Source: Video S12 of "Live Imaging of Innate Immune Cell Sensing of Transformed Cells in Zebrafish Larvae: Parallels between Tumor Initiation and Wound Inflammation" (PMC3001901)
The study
The authors film leukocytes in the skin of living, anaesthetised zebrafish larvae in which mucus-secreting skin cells express oncogenic human HRAS (V12RAS), and test which signals affect leukocyte behaviour.

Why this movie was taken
It compares ways of interfering with hydrogen peroxide production. Four panels, left to right, show similar flank regions of different V12RAS larvae: A, control (untreated in the caption, but labelled "Control morphant 4dpf" in the frame); B, DPI, a pan-NADPH oxidase inhibitor (4 dpf); C, DDC, a superoxide dismutase inhibitor; D, morpholino knockdown of DUOX, an NADPH oxidase that makes hydrogen peroxide. Green: V12RAS-eGFP, mostly at the membrane of V12RAS cells. Red: LysC:DsRed leukocytes, largely neutrophils. Confocal, 1 frame per min, about 120 min. Printed scale bars 48 µm. The last usable frame shows coloured leukocyte tracks drawn over a still image.

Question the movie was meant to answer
How do leukocytes move through the flank skin, and relative to the V12RAS cells, in each of the four conditions, and do the conditions differ?

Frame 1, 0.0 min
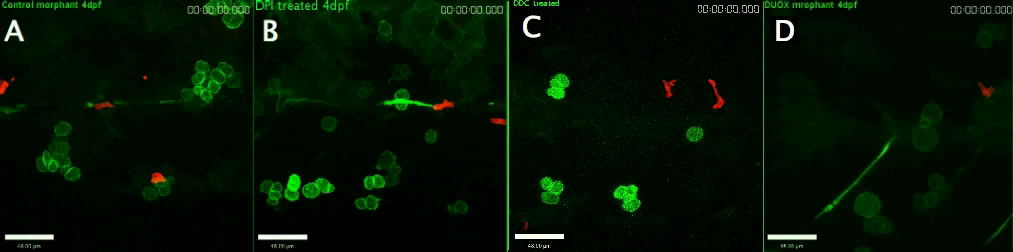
Mucus-secreting cells in the larval flank skin express V12RAS-eGFP, and LysC:DsRed leukocytes, largely neutrophils, patrol the same tissue. The tagged oncoprotein outlines many rounded cells, about 15 µm across in most larvae but up to about 28 µm and dimmer in the DUOX morphant, alone or in small clusters, which may be clonal. In zebrafish wounds, DUOX makes hydrogen peroxide that helps draw leukocytes in (PMC3629559), and the experiment asks whether V12RAS cells attract them through the same signal. The three treatments hit that supply at different points: DPI blocks NADPH oxidases broadly (and other flavoenzymes), DDC blocks the dismutase step from superoxide to peroxide, and the morpholino removes DUOX itself.

At the start, each region holds only one to three leukocytes. In the control, one sits compactly against a small V12RAS group, while another lies along a thin GFP-positive strand. With DPI, one leukocyte abuts the end of a bright, elongated GFP-positive structure, so closeness to labelled cells is not exclusive to the control. The two main DDC leukocytes are elongated, as crawling cells often are, but touch no V12RAS cell; the single DUOX-morphant leukocyte also lies apart. With so few cells, and V12RAS cells differing in number, size and brightness between larvae, these positions cannot yet show recruitment or its loss; movement over time must.

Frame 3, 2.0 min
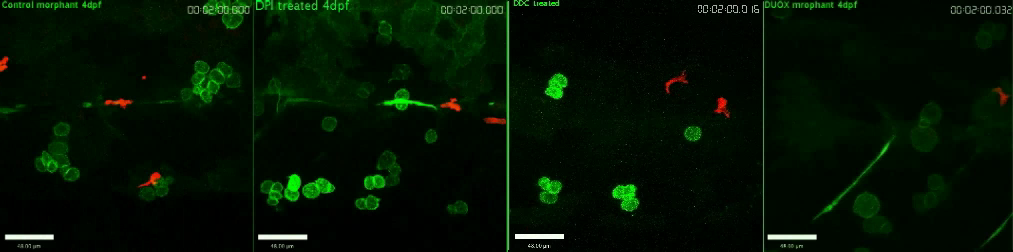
Leukocytes crawl in all four larvae, so blocking peroxide production has not stopped motility itself; any effect would have to be on guidance. The DUOX-morphant leukocyte travels about 15 µm in two minutes, heading out of view and away from the V12RAS cells. That pace matches the control leukocyte on the GFP-positive strand, which bunches up and then stretches forward along it, probably by actin-driven extension and rear contraction. The strand may serve as a track; the cell's heading toward a V12RAS cluster could simply follow from that.

The other control leukocyte keeps its body on its V12RAS group while extending a thin process away, so it is probing or starting to leave. With DPI, a leukocyte separates slightly from the elongated structure it abutted. In the DDC larva, one leukocyte forks and then keeps one arm, consistent with competing pseudopods, while its neighbour shortens. V12RAS cells stay in place; no leukocyte makes a new contact.

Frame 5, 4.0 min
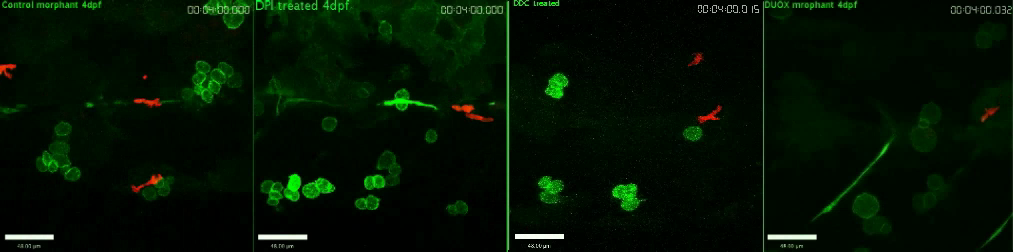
Leukocytes keep crawling in every larva, and one in the DDC larva now closes on a V12RAS cell. It elongates, pushes a front toward a lone V12RAS cell and narrows the gap from roughly 15–20 µm to a few micrometres, without clear contact. DDC therefore does not rule out close approaches, though one approach could be chance. Its neighbour crawls the other way and shrinks to a smaller, dimmer shape, perhaps contracting or leaving the focal plane.

The control leukocyte on the strand advances steadily, about 28 µm in two minutes, still toward the V12RAS cluster, supporting the track idea without excluding attraction. The other control leukocyte thickens its process while staying on its V12RAS group, so it has not left. With DPI, two leukocytes converge and touch or overlap; signalling between them or a shared path could explain this.

The DUOX-morphant leukocyte turns back into the region, so my earlier reading that it was leaving was premature.

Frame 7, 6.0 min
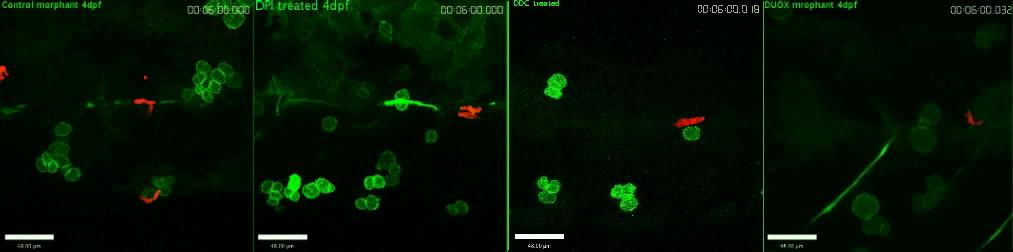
The DDC-treated leukocyte now meets the lone V12RAS cell, so contact is still possible with superoxide dismutase inhibited. One prong touches or nearly touches the V12RAS cell's edge at 5 min. A minute later the leukocyte has streamlined and lies across the top of the cell, its front already past it. It may be scanning the surface or simply gliding by; whether it stays will help tell. Its neighbour vanishes within a minute, which favours leaving the focal plane over contraction.

In the control, the strand leukocyte stalls about 25 µm short of the V12RAS cluster and sends a process sideways off the strand. This weakens the idea of steady attraction and shows that the strand does not confine it. The other control leukocyte slides around its V12RAS group to the underside, apparently still touching, as if patrolling the surface.

With DPI, the two leukocytes stay bunched together, making no V12RAS contact. The DUOX-morphant leukocyte crawls about 15 µm toward a V12RAS pair, then forks, still well short.

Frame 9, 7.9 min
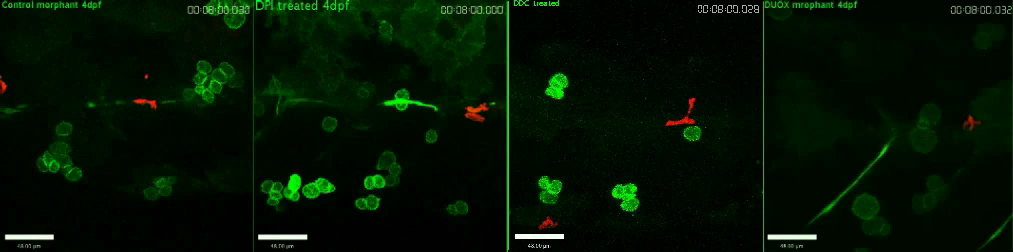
Contacts between leukocytes and V12RAS cells prove temporary: the control leukocyte that had stayed on its V12RAS group since the start is gone within a minute. The field edge is too far to reach at the speeds seen, so it probably moved out of the imaged depth. Its V12RAS group remains looking intact.

In the DDC larva, the leukocyte on the lone V12RAS cell extends an arm about 20 µm away from it while its other end slides past. Only the middle still touches or nearly touches, which fits competing fronts and a passing encounter better than a stable attachment. Another leukocyte comes into view, growing larger about 12 µm from a V12RAS cluster. It is almost certainly not the one lost earlier, which vanished more than 200 µm away only three minutes before.

The control strand leukocyte branches, then retracts its side processes without advancing. The DPI pair and the DUOX-morphant leukocyte likewise reshape nearly in place. Pausing therefore occurs with and without peroxide interference, so these minutes show no difference between conditions.

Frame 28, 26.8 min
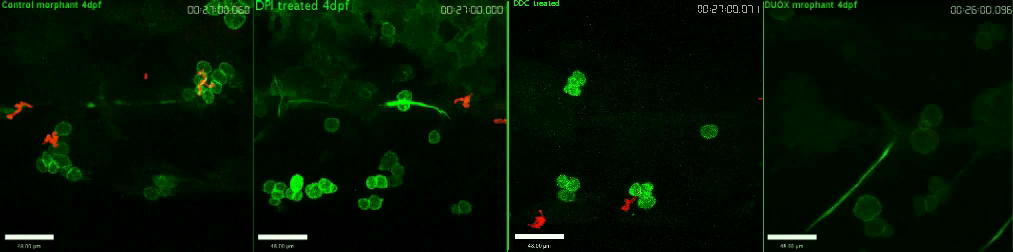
Leukocytes now enter V12RAS clusters in both the control and DDC larvae. In the control, the stalled strand leukocyte first crawls back about 40 µm along the strand, then turns again, covers about 50 µm in six minutes, meets the cluster and spreads among its cells. Its earlier stall therefore says less against attraction than I suggested, though the strand could simply have led it there. A second control leukocyte comes to another group and stays against it for several minutes, reshaping but barely advancing, and a third has entered.

In the DDC larva, the leukocyte on the lone V12RAS cell has crawled off, confirming a passing contact. The one that appeared near a lower cluster spreads over its cells at about 12–14 min, leaves and dims. Probably the same cell brightens again and threads between or over the cells of the neighbouring cluster at about 24–26 min, before pulling out on the side it came from. Each visit lasts only about three minutes. Another leukocyte bypasses the first cluster.

With DPI, the pair has separated and neither leukocyte engages rounded V12RAS cells. The DUOX-morphant leukocyte comes within about 5 µm of a V12RAS pair, brushes along a lower V12RAS group at about 16–19 min while moving steadily, and leaves the field. Lingering contact thus looks strongest in the control, but numbers remain tiny. The V12RAS cells look intact throughout.

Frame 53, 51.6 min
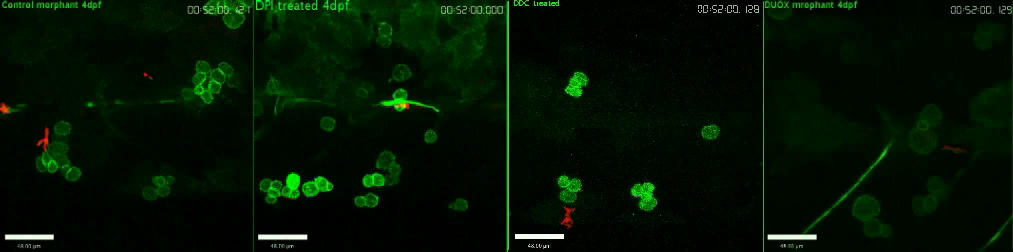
Leukocytes now visit or approach V12RAS cells in all four larvae, which weakens my impression that the control stands out. In the control, both earlier visitors have left their groups, one only after about 15 min in and around the upper cluster, so even lingering contacts end. Another leukocyte slides beneath that cluster without stopping and runs about 190 µm along the strand in 14 min. It then leaves the strand, reverses and extends an arm toward the nearby V12RAS group, lying against it by 52 min. That late turn off the track fits a short-range cue from the V12RAS cells better than passive track-following, though it ignored the first cluster and a random turn could do the same.

With DPI, a leukocyte creeps along the elongated structure at roughly 4 µm/min and tucks under the rounded V12RAS cell beside it, so engagement is not abolished. In the DDC larva, a leukocyte moves over the cells of one cluster for about five minutes and leaves, while a second hovers below. One of these two, which cannot be told, then reaches the neighbouring cluster. A dim DUOX-morphant leukocyte, probably deeper, crawls in along a straight line, to within about 7 µm of a V12RAS pair. The V12RAS cells still look intact.

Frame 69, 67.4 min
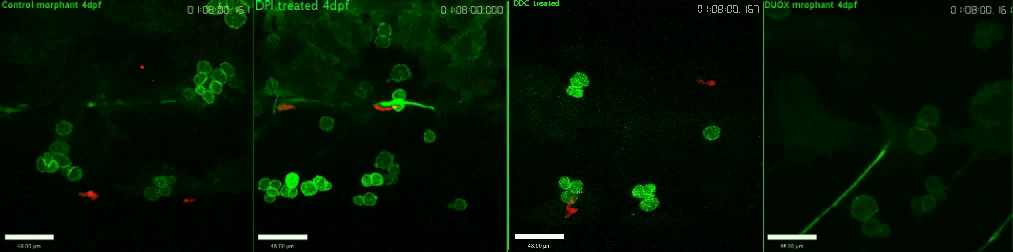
The control leukocyte pressed against a V12RAS group at 52 min works its way in among that group's cells by 53 min and stays for about 12 min with almost no net movement. It repeatedly curves around one cell's border as if examining its surface, then pushes a forked front out between the cells, pulls free by 65.5 min and crawls off at about 13 µm/min. A second leukocyte overlaps a V12RAS cell at the field's edge for about 11 min, then disappears. The V12RAS cells look intact, so this is prolonged but transient contact without visible engulfment.

With DPI, the leukocyte spends about seven minutes under the rounded V12RAS cell, passes right beneath it and emerges at the other end of the elongated structure. It then turns round, and its front reaches back under the cell by 67.4 min. It therefore returns to the same cell, as repeated probing would produce, although the structure may also channel it there. A newcomer follows the strand toward it at 4–5 µm/min, then stalls. In the DDC larva, a leukocyte comes into view below a cluster and reaches its edge, while another bypasses the lone V12RAS cell.

The dim DUOX-morphant leukocyte has withdrawn along the line by which it came, with no clear contact seen. That nearly empty field could reflect reduced recruitment, but also sparse sampling or depth.

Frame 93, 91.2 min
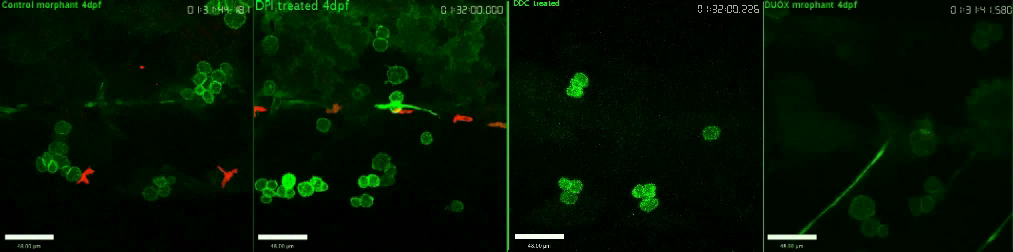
Leukocyte traffic differs sharply among larvae. In the DDC larva, a leukocyte stays on a lower V12RAS cluster for about nine minutes, wrapping one cell after another, then pulls away and leaves. Long probing is therefore possible with superoxide dismutase inhibited. The field is then empty from about 81 to 91 min, as is the DUOX-morphant field, so an empty stretch alone cannot show failed recruitment.

Control leukocytes still visit and leave. One spreads over a dim V12RAS group at 83–84 min, then crawls away at about 9 µm/min and ends three-armed, probably with competing fronts. A second comes into view below another group and pushes against its edge by 90–91 min.

With DPI, one leukocyte passes back beneath the rounded V12RAS cell on the elongated structure, and later another lies against that cell. Five leukocytes occupy the same path by 91 min, so NADPH oxidase inhibition prevents neither entry nor crawling. One passes straight over another in the opposite direction, favouring a shared two-way tissue route over a common attractant source. None visits the bright clusters below, perhaps because the route lies elsewhere.

One DUOX-morphant V12RAS cell shrinks by about a third between 70 and 81 min as GFP-rich membrane gathers in bright folds against its neighbour. No labelled leukocyte touches it; secretion, extrusion or an unlabelled macrophage could each be responsible. The other V12RAS cells look intact.

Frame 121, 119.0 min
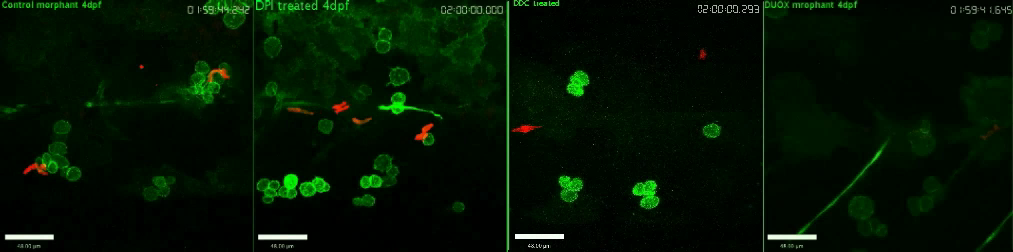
Leukocytes now show two modes of movement: fast transit and lingering at V12RAS cells. In the DDC larva, one leukocyte hovers about 10 µm from the lone V12RAS cell for about 14 min, then leaves. Meanwhile another grazes that cell at 111 min, leaves it within a minute, then crawls about 190 µm in eight minutes. It follows a nearly straight line between the clusters, so superoxide dismutase inhibition has not impaired propulsion or persistence; a tissue boundary such as the horizontal myoseptum may guide it.

In the control, the leukocyte at the edge of the lower-left group moves in among its cells and works around them until about 106 min, some 15 min in all. One leukocyte then runs about 170 µm along the strand in 10 min and meets a second beneath the upper cluster. Once they overlap they cannot be told apart: one leaves along the strand, while the other enters the cluster and works around it for eight minutes. A further leukocyte appears below the lower-left group and reaches it by about 117 min, consistent with attraction.

With DPI, a leukocyte moves from the elongated structure's tip to a small rounded V12RAS cell and stays beside it for about three minutes, so lingering is not control-specific. A dim DUOX-morphant leukocyte enters but stays far from V12RAS cells, and the shrunken cell there does not recover. The other V12RAS cells look intact.

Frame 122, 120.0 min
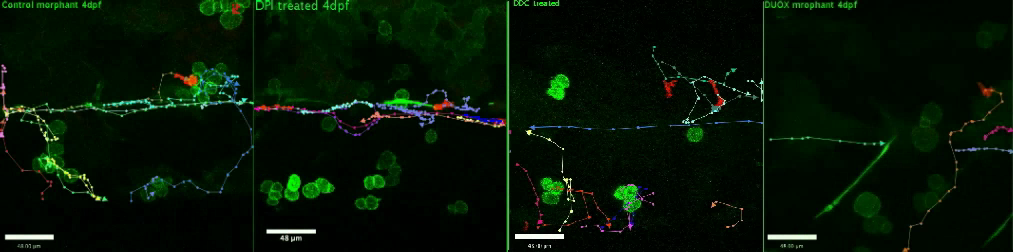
The summed tracks show where leukocytes went over two hours; they are drawn on an earlier still, so leukocyte positions here are not last-minute movement. Control leukocytes run along the strand but also leave it, and their paths knot around the upper and lower-left V12RAS groups, as repeated probing would produce. With DPI, paths stay on the strand corridor, tangling only beside the elongated structure and its neighbouring V12RAS cell, and none reach the bright clusters below. Even so, leukocytes repeatedly spent seven or eight minutes under that one cell, so what differs is which V12RAS cells are visited rather than whether contact can last. The few DUOX-morphant paths are mostly direct, without knots around V12RAS cells, and one crosses skin where no leukocyte was visible in the film. This restores some of the contrast I discounted at 52 min and fits peroxide from DUOX helping to divert patrolling leukocytes.

DDC fits less neatly: besides the straight, fast transit, paths turn toward and tangle at both lower clusters. They are drawn slightly to one side because the larva shifted about 19 µm early on, but leukocytes were seen on those cells. Superoxide dismutase inhibition may be incomplete, or other cues may suffice. With one larva per condition and differing V12RAS layouts, the link to peroxide remains suggestive.

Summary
Leukocytes, largely neutrophils, patrol larval flank skin by extending and retracting competing fronts, and repeatedly visit V12RAS cells that stay in place. They crawl in all four larvae from the first minutes, so the treatments do not abolish motility. Visits are temporary. Control leukocytes stay longest and at most sites: about 15 min in and around the upper cluster from 23 min, about 12 min in the lower-left group from 53 min and about 15 min there from 90 min, and again at the upper cluster at the end. DDC leukocytes cross a lone V12RAS cell at 5–8 min and visit both lower clusters, for three to five minutes near 13, 25 and 41 min and about nine minutes from 67 min. DPI leukocytes mainly travel along the strand, five lying in that corridor at 91.2 min, but spend seven or eight minutes at a time under one rounded V12RAS cell on it. The DUOX-morphant field is often empty, and its one contact, at 16–19 min, is a brush in passing. V12RAS cells look intact except one in the DUOX morphant, which shrinks after 70 min without a labelled leukocyte nearby. DUOX peroxide may help divert patrolling cells.

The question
Partly answered. Leukocytes move in every condition, but their relation to V12RAS cells differs. Control paths leave the strand and knot around V12RAS groups; leukocyte signal overlapped some group in about 69 of the 121 live frames. DPI paths stay in the corridor and miss the bright clusters below, yet contact with the V12RAS cell on the route is prolonged, so engagement is not abolished. DUOX-morphant paths are few and mostly direct, with overlap in only about four frames. DDC is intermediate, with about 23 frames of overlap and tangled paths at both lower clusters, so it does not match the other two treatments. The 120-min tracks show this best, supported by 26.8, 67.4 and 91.2 min. One larva per condition, differing V12RAS layouts and few, sometimes dim leukocytes leave the role of peroxide suggestive.

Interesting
1. Leukocytes share a two-way route along the flank: in the DPI larva, one passes over another in the opposite direction. In the study's eGFP-only film, leukocytes also cross the flank along one horizontal line and stay off the labelled cells, so such a route probably does not need V12RAS. A tissue boundary, such as the horizontal myoseptum, or a nerve may guide them. I am fairly sure of the route, not its identity. Labelling nerves, vessels and matrix would test this.

2. Leukocytes squeeze among V12RAS cells for up to about 15 min, then leave without visible engulfment, and in the DPI larva one returned to the same cell. This could be surveillance, or delivery or receipt of signals. The transience is clear, its function is a guess. Dwell times in many larvae, followed by longer tracking of visited cells, would test it.

3. A V12RAS cell in the DUOX morphant loses about a third of its area between 70 and 81 min, its membrane gathering in folds, with no labelled leukocyte touching it. Mucus release, extrusion or an unlabelled macrophase-lineage cell could explain it; confidence in the shrinkage is good, in the cause low. Imaging with a macrophage label and at finer depth would help.

